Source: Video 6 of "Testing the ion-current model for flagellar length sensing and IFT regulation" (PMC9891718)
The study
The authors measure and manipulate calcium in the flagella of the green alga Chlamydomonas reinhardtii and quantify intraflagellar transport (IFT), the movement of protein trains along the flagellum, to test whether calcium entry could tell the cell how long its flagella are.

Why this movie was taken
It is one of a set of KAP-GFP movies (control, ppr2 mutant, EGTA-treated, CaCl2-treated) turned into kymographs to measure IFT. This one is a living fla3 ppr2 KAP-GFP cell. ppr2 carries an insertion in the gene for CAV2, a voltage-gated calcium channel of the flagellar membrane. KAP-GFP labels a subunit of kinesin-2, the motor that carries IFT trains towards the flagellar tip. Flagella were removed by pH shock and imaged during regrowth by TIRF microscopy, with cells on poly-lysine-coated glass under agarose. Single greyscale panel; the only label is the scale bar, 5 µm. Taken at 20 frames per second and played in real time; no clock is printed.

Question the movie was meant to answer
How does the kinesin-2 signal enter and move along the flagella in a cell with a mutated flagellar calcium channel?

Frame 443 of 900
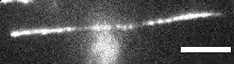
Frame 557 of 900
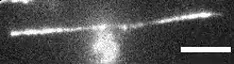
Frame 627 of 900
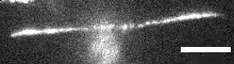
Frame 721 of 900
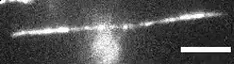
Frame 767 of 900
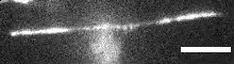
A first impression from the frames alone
Basal motor pool loads and then discharges as a group of trains. Seen: a fixed KAP-GFP speck brightens while the first micrometres of its flagellum are empty (around frames 770-796 and 847-873). It dims as compact trains leave, then recovers within about a second. My earlier whole-movie measurement had the speck leading the proximal signal by about 1.3 s (correlation about 0.5), with a weaker lead at the inner speck. Known: KAP-GFP forms pools at the basal bodies that exchange within seconds. Inference: trains may be released in bursts from a pool that partly empties, so entry rate depends on a release step as well as on how much motor is recruited. Any calcium brake could act on either step. Small cell shifts also change speck brightness, so confidence is moderate.

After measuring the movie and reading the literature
Motor store at flagellum base dips per train
At the base of one flagellum of one living algal cell, a spot of motor protein dimmed as 8 of the 9 largest groups of motors left and refilled within about a second, a behaviour already measured and published in 2017; smaller departures showed no reliable dip.

Flagella are built by trains of proteins that gather at the basal body and are pulled outward by kinesin-2. In this ppr2 cell both basal bodies lie within the imaged layer as two specks about 0.6 µm apart, each at the base of one flagellum. The first reader saw the outer speck fill while its flagellum was empty and dim as trains left.

What cannot be tested here comes first. There is no non-motor marker, no bleaching and no control pool: none of four other movies shows resolved specks. So this is one speck in one cell, and its cause is inferred.

For large trains the pattern is in the pixels. At the named frames the speck goes 228, 187, 234, 192, 223 while the proximal flagellum does the reverse and local background stays flat. Over 11-45 s the speck leads by 1.5 s, r=0.47 against a chance limit of 0.37; most of that is travel, leaving 0.6-0.7 s at the base. The speck dims at 8 of the 9 largest departures, by 16 of about 105 grey levels (p<0.001), while the other speck, cell edge and cell body each dim at only 3 of 9. Regressing all three out leaves 11.6, still 8 of 9. Half-refill takes about 0.5 s.

Other results went the other way. Over all departures the dip is positive in only 11 of 18 (sign test p=0.24), although the mean drop exceeds chance. The size cut was chosen afterwards. The inner speck is not robust (p=0.115), and scaling with train size is lost after body regression (rho 0.34, p=0.17). Speck brightness also varies with the cell body (r=-0.54), and removing speck centroids too makes the lead non-significant.

The best explanation is normal withdrawal of large trains from the basal pool. A release step that sets entry is not established: brightness before departure does not predict train size (p=0.27), and the size-interval relation is borderline (p=0.05). Calcium is untested.

The source paper plots flagellar KAP-GFP, not the pool; Figs 6 and 7 follow IFT54 with calcium. Wingfield and colleagues reported the effect in 2017 with the same reporter: 16.1% dips for bright trains, 5-10% estimated for dim ones. Our 11-16 of about 105 for large trains is similar. Only the ppr2 cell is new, and it lacks a control.

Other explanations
1. Height or tilt change as sole cause (~8%; partial contributor likely). For: outer speck vs cell body r=-0.54; both specks brighten over the movie; lead weakens to p=0.26 when speck centroids are regressed out, though centroids are themselves pulled by trains; drop-size scaling weakens after body regression. Against: at the nine largest departures neither inner speck (3/9) nor cell edge (3/9) nor body (3/9) drops, and the outer drop persists after regressing all three (11.6, 8/9, p<0.001).
2. Passing-train light in the speck region (<4%). For: flagellum begins within ~0.6 µm. Against: neighbouring signal is high when the speck is dim; raw and background-corrected measures agree; reading trains only at x=146-165 still gives 14.3, p=0.012.
3. Chance from slow traces (~3%). For: few events, thresholds chosen afterwards, sign test for all departures p=0.24, peak-trough percentage only marginal. Against: shift-null p<0.001, controls flat.
4. Regulated threshold release (not excluded, ~10%, compatible with the best explanation): for, rho 0.50 with preceding interval; against, no significant relation to pool brightness.

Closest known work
Nearest: PMC5451262 (Wingfield 2017 eLife), opened by passages. Same reporter, same event: a train's departure transiently lowers the KAP-GFP basal pool by 16.1% (SD 7.2, n=18 bright trains), 5-10% estimated for dim ones; Fig. 5A-B described as pairing exits and pool dips; KAP-GFP recovers <4 s after bleaching; trains queue; KAP joins shortly before exit. Left as new: only that it is seen in one ppr2 cell, plus a 0.6-0.7 s lead estimate, without a control.
Ludington 2013 PNAS (PMC3593837): not openable; from memory it proposes avalanche-like release of loaded material. A lead only.
PMC11043347 (C. elegans 2024), opened by passages: kinesin-II docks on trains at the ciliary base before entry; other organism, single molecules.
PMC7017341, opened by passages: flagellar injection in length mutants; nothing on pool dips in the passages returned.

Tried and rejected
Two-Gaussian fits with free positions: dragged by leaving trains. 1.3 s as the pool-to-train delay: mostly travel. Peak-to-trough percentage: biased, 15% at random times. Inner-speck drop: p=0.03 with 17 events, 0.115 with 18. Drop scaling with train size: lost after body regression. Base regions in videos 5, 7, 8: no separate pool. Left-right coordination: r -0.30 to 0.23, not pursued.

